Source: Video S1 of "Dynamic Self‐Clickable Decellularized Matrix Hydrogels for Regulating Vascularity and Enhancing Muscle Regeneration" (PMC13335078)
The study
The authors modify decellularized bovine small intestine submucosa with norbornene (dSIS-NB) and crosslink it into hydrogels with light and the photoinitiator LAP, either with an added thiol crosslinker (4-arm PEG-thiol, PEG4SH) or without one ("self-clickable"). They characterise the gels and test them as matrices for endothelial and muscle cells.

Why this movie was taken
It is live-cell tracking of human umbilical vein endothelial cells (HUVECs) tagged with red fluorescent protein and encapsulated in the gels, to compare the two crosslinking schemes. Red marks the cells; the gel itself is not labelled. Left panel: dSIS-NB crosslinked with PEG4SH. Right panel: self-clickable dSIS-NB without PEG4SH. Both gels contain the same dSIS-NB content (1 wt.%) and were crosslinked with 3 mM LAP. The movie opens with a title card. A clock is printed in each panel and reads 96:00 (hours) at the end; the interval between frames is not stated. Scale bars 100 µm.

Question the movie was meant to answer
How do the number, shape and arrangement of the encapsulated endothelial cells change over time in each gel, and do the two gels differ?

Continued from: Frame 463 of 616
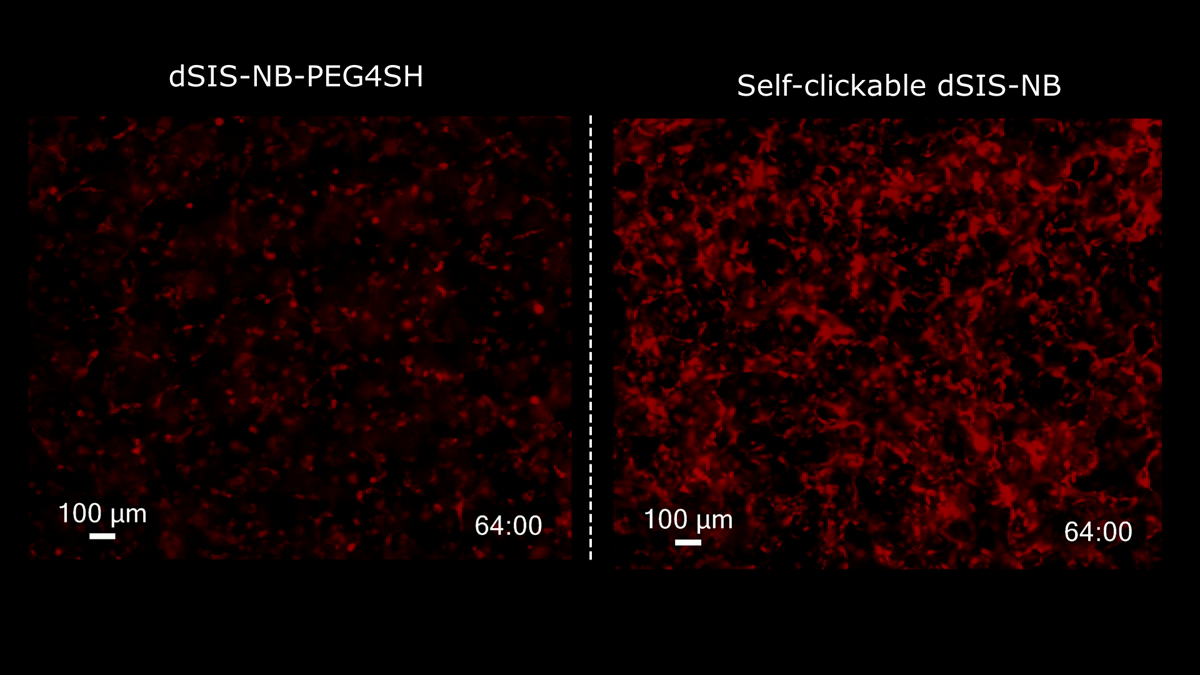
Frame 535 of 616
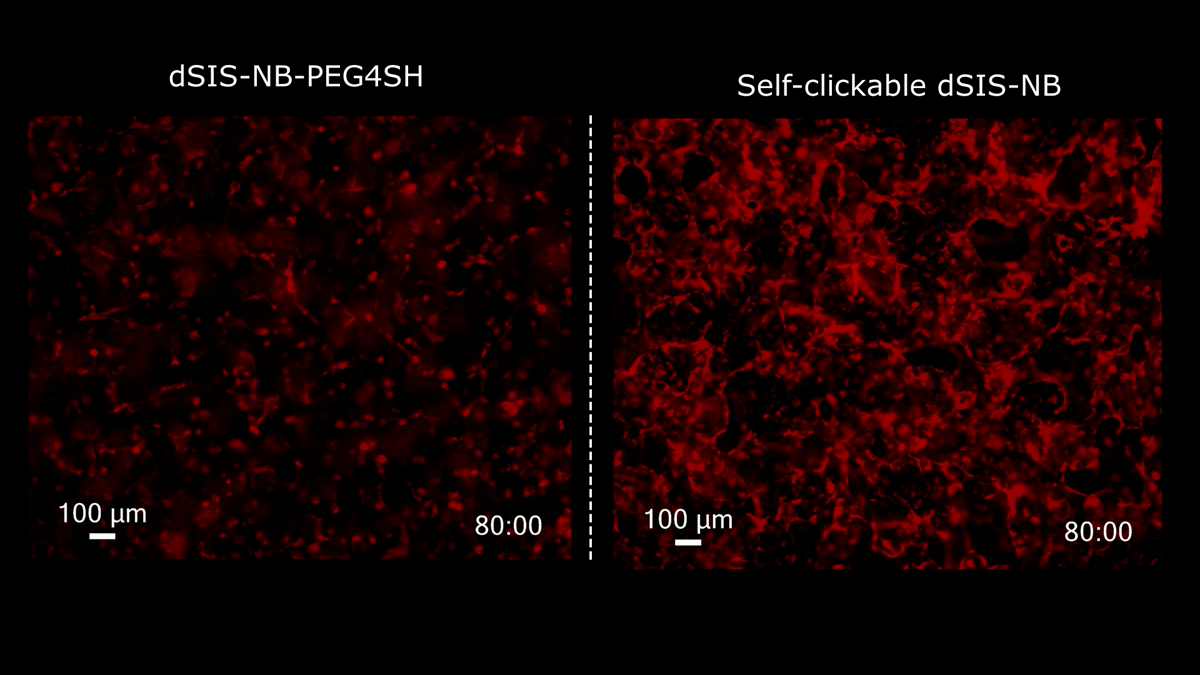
The endothelial cells in the self-clickable gel are now reshaping their cords around distinct openings. From 68-72 h, several cell-poor spaces gain smooth rims of curved, joined cells, and a few are roughly 100-250 µm across. One stays open through 80 h, another appears by 76 h and sharpens into an ellipse, while a third, clear at 72-76 h, is obscured by cells by 80 h. The network is therefore still changing, through traction, matrix cleavage and migration, probably, though focus shifts may reveal or hide openings. Their smooth rims make local matrix loss or tearing plausible, and the cells may be lining these cavities. They are much wider than typical capillary lumens, and this view cannot show whether they are enclosed tubes.

In the PEG4SH gel, more cells become slender, and by 80 h some extend long, thin processes or form short chains. Most remain round and no continuous network forms, so these cells are slowly gaining room to spread but still lag well behind.

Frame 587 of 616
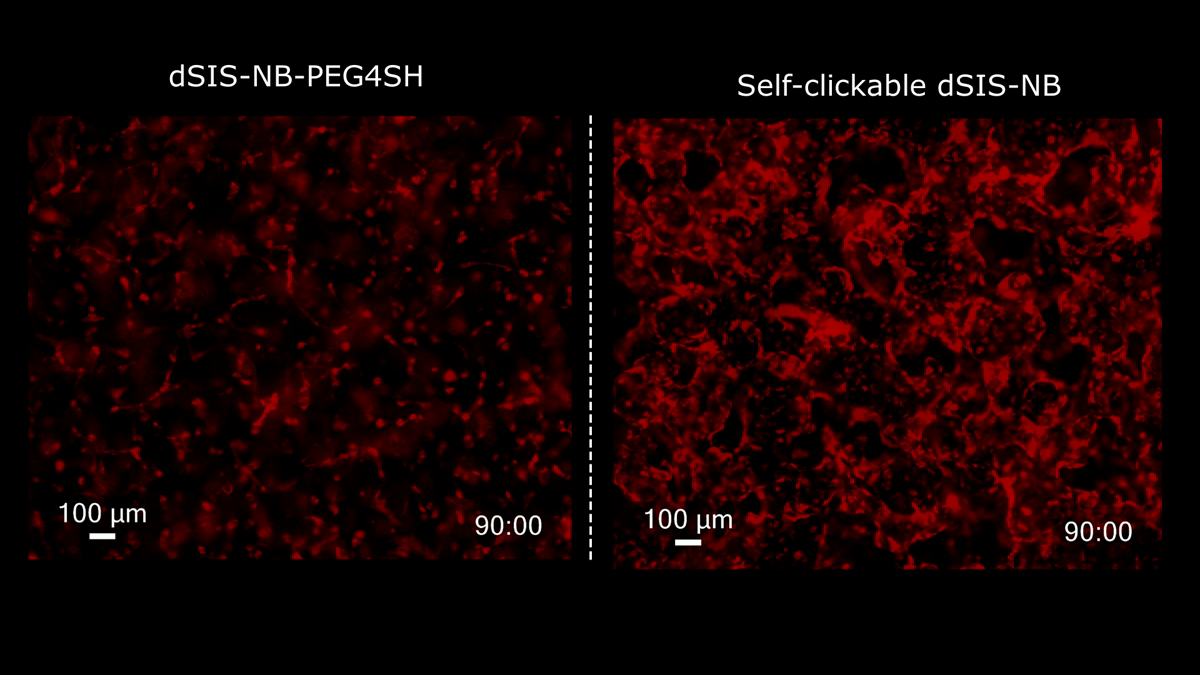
The endothelial cells in the self-clickable gel keep opening and reshaping cavities rather than settling into a stable cord network. One large opening and a lower elliptical one persist through 90 h, though their outlines change and round cells or debris now crowd the lower rim. Above them, a narrow oval and a dark space lie side by side at 84 h, separated by a thin wall of cells. That wall loosens at 86 h and is gone by 88 h, leaving one opening about 300 µm across that keeps the oval's thick outer rim. The partition has probably torn, or its cells have retracted, so that neighbouring spaces merge. Persistence over many hours makes a passing focus effect less likely for the main openings. Cell traction and proteolysis are probably thinning a weakly crosslinked matrix, with rim cells pulled back or lining the gaps. The widening could thus reflect local matrix failure as much as vessel maturation, and RFP cannot separate these.

In the PEG4SH gel, slender cells extend further and a few curved chains lengthen by 90 h. Most cells remain round, with no comparable cavities, consistent with a mesh that still resists remodelling.

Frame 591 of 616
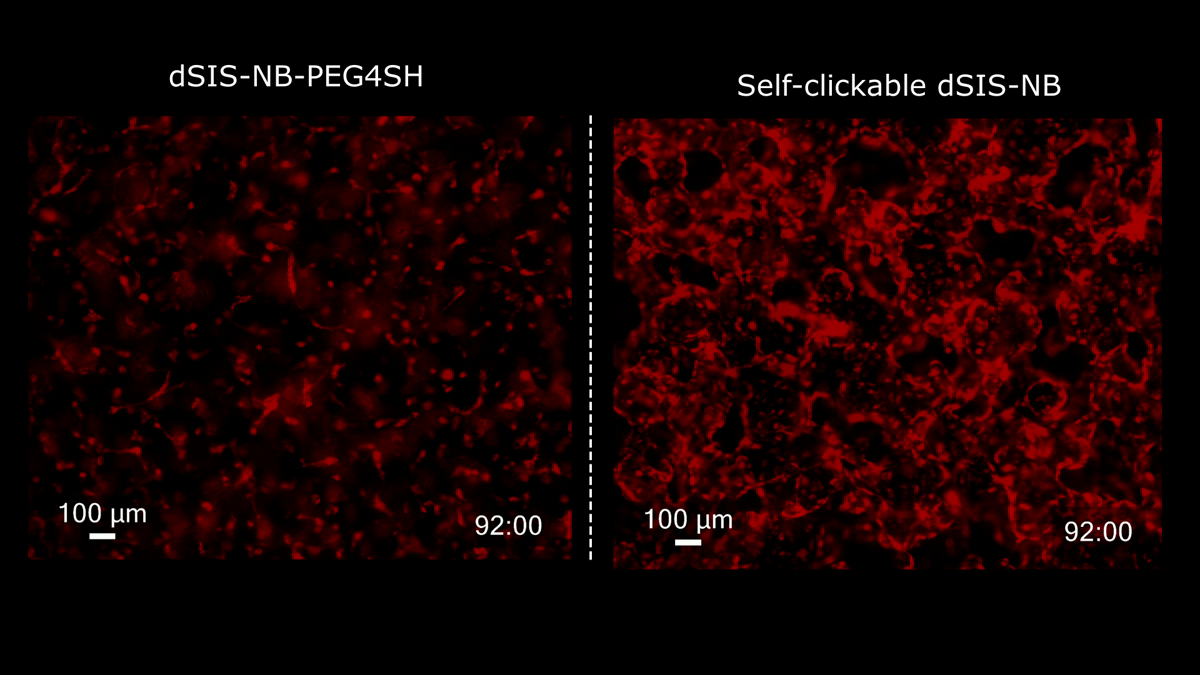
The endothelial cells in the self-clickable gel mostly maintain their cavities between 90 and 92 h, while the cells along the edges keep rearranging. The largest openings stay in place with similar widths, so they behave as lasting gaps in the cell-matrix network. A second narrow oval, below the large merged opening, keeps its length of about 230 µm, but its smooth border becomes thinner and more broken and a lobed strand reaches further inside. Nearby, a curved cell or chain closes further around a small space that still holds round bodies. Rim cells are probably shifting their adhesions and contacts, though slight focus changes could also alter these thin outlines. The merged opening shows no sign of dividing again, so the loss of the wall inside it has lasted.

In the PEG4SH gel, some long processes seen at 90 h are shorter or no longer visible, while other slender cells persist. The cells may be extending and retracting without forming stable connections, or their thin processes may have left focus. Most remain round and no network has formed.

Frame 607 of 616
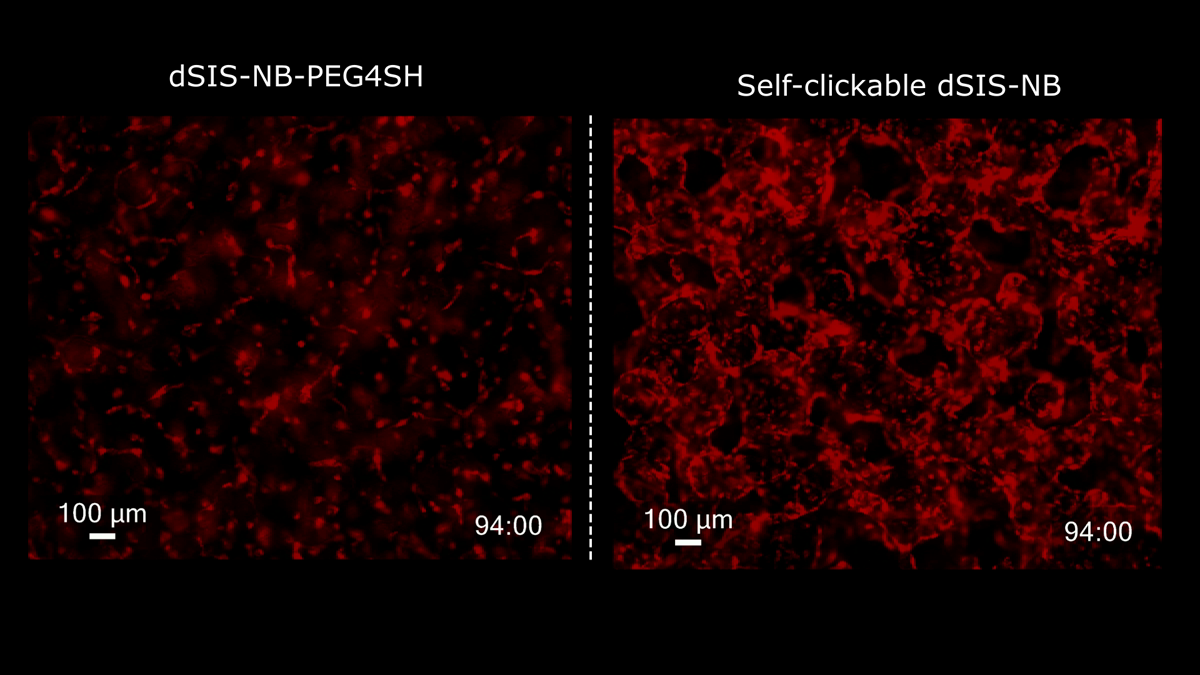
The endothelial cells in the self-clickable gel now border more sharply defined cavities. Between 92 and 94 h, a dark space beside the small ring becomes a nearly round opening roughly 130 µm across. The strand growing into the narrow oval pinches its upper part, so the clear space left is shorter and rounder but not wider. A larger opening below them deepens to about 200 µm with a lobe of cells projecting into it. Rim cells are probably pulling back matrix or spreading along its exposed surface. Several spaces and many small round bodies sharpen together, however, so a slight focus shift probably contributes. The older large cavities persist, supporting lasting gaps, but closed lumens remain unproven. The small ring still encloses round bodies and has not clearly sealed.

In the PEG4SH gel, individual cells change shape or orientation, and several slender ones are now clear toward one edge. Most remain round and separate, so continuing protrusion and retraction has not produced a connected network.

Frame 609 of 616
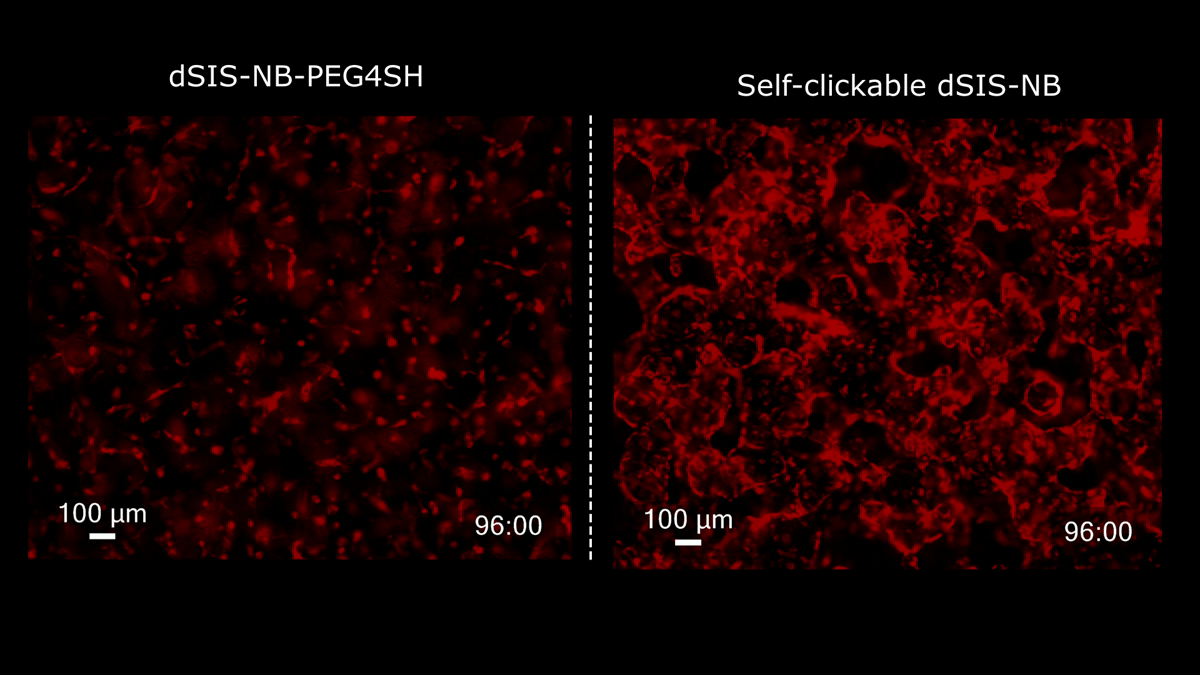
The endothelial cells in the self-clickable gel are still remodelling at 96 h, so their network has not settled. The clearest change is in another ring of cells, about 130 µm across and lower in the gel: broken at 94 h, its outline is complete at 96 h, with round bodies still inside. The small ring nearby the earlier cavities also looks more continuous. Such closure is what cells lining a tube or vesicle would show in cross-section, but one focal plane cannot prove a lumen. Below the centre, a dark space that already persisted for hours gains a rounder rim of joined cells, almost 200 µm across. The lobe projecting into the neighbouring large opening is no longer distinct, and that opening is flatter. Some other rims blur as these sharpen, so focus probably adds to the apparent speed.

In the PEG4SH gel, a few thin processes are longer or clearer and one short chain persists, but most cells stay round and separate.

Over four days, the self-clickable gel permitted earlier and far more extensive multicellular organisation, consistent with a more easily remodelled matrix. Microvascular endothelial cells seeded on other submucosa and bladder matrix gels likewise formed longer networks where stiffness was lower (PMC7503911). Unequal visible density and possible gel breakdown still limit the comparison, and vasculogenesis in the strict sense needs evidence of junctions and lumens.

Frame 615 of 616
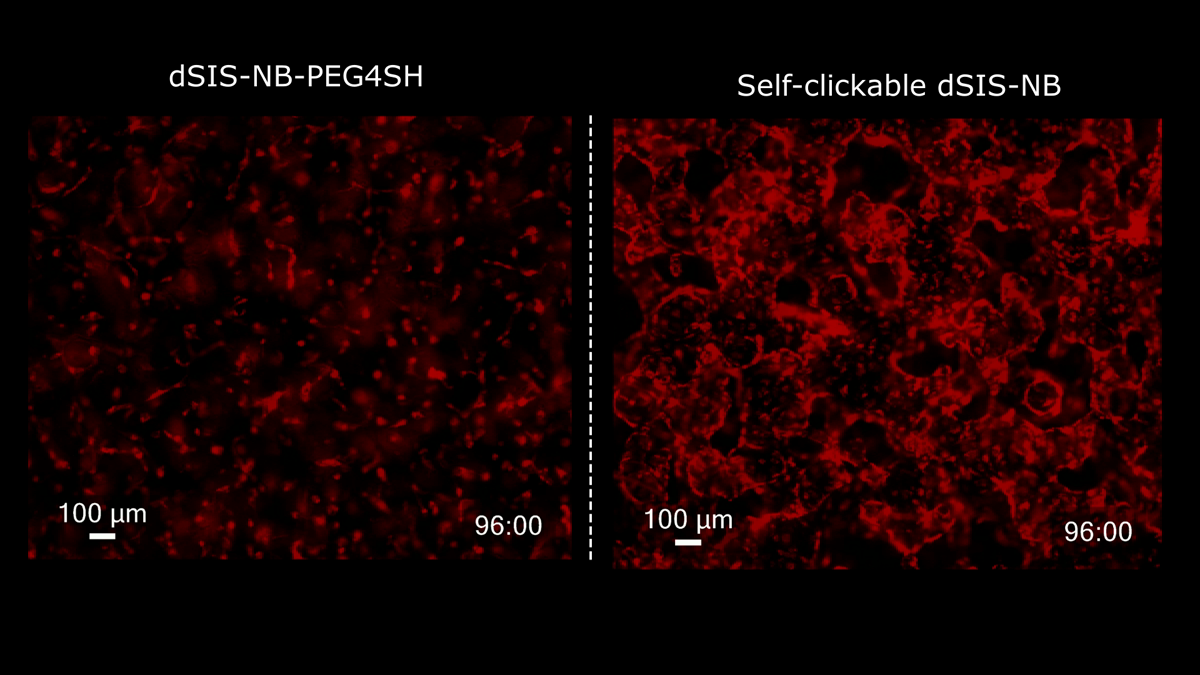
The endothelial cells show no change in either gel. Both clocks stay at 96:00 and every cell, cord and cavity keeps its shape and place, so this is the last time point being held and does not mean that the self-clickable network has settled or that the PEG4SH cells have stopped extending.

The held view does show what the added crosslinks leave possible. Among the many round cells in the PEG4SH gel, some are slender and a few processes meet in a small branched figure, so these cells can probably still adhere and protrude but rarely reach enough partners to build a network. Whether they would catch up, and whether the self-clickable cavities would become lumens or keep widening as the matrix fails, lies beyond this recording. Depth-resolved imaging of junctions and matrix, with live/dead staining for the round cells, would be needed to decide.

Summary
Endothelial cells dispersed in a matrix gel must adhere, protrude, make room and find neighbours before they can build vessels. At 0 h they were round and scattered in both gels, in nearly equal visible numbers, and little spreading was visible through 16 h. In the self-clickable gel, short elongated cells appeared at about 24-26 h. Many were irregular or drawn out by 32 h, and by 48 h many had lined up in short chains. Longer branching cords followed by 60-64 h, and from about 68 h smooth-rimmed cavities opened, some lasting for many hours. Two neighbouring spaces merged by 88 h as the wall between them was lost, and one ring of cells completed its outline at 96 h. In the PEG4SH gel, a few cells elongated from about 40 h and cells gradually left their starting places; slender processes and short chains became more common by 80-90 h, but most cells stayed round and separate. Integrin adhesion, actomyosin traction and matrix proteolysis probably drove these changes, with the extra PEG4SH links slowing them; in related dSIS-NB gels, PEG4SH concentration sets stiffness (PMC12696786). The RFP shows only the cells, so these mechanisms remain inferred.

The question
The movie answers this partly. It shows clearly that shape and arrangement differ: the self-clickable cells spread earlier and formed cords and cavity borders, while most PEG4SH cells stayed round and formed only isolated chains. Frame 173 gives the baseline, 317 the first divergence, 391 and 463 chain and cord assembly, and 587-615 the late difference. Cell number is answered only in part. Distinct bodies matched at 0 h, then rose by about half in the self-clickable gel by 16 h while staying level in PEG4SH, where they later rose to roughly one and a half times the start. Once self-clickable cells spread and overlapped, they could no longer be counted, and focus, depth and brief panel-wide haze in the PEG4SH recording mean that none of this proves proliferation. One field per gel and unequal visible density weaken the attribution to crosslinking, and vasculogenesis is unproven without junctions and lumens.

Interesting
1. In the self-clickable gel, cells border cavities roughly 100-300 µm across, which can merge, and one ring about 130 µm wide closes around round bodies. These could be developing lumens, but local matrix loss seems at least as likely for the larger ones given their width. I am confident that they persist, not of their cause. Labelled matrix, confocal stacks, VE-cadherin and polarity staining, and protease or myosin inhibitors would help separate these.

2. In the self-clickable gel, blurred RFP-positive bodies appeared within about 2 h and the number of distinct cells then climbed to 16 h. The first step is too fast for division, so the soft gel may have swollen or settled and brought cells into view. I am moderately confident. Embedded beads and repeated depth stacks would test it.

3. A minority of PEG4SH cells spread late while most neighbours stayed round. They may occupy looser patches, have more protease activity, or have escaped injury during gelation. The variation is clear, its source a guess. Single-cell tracking with live/dead dyes, a protease reporter and local stiffness mapping, plus protease-cleavable crosslinkers at matched density, could distinguish these.

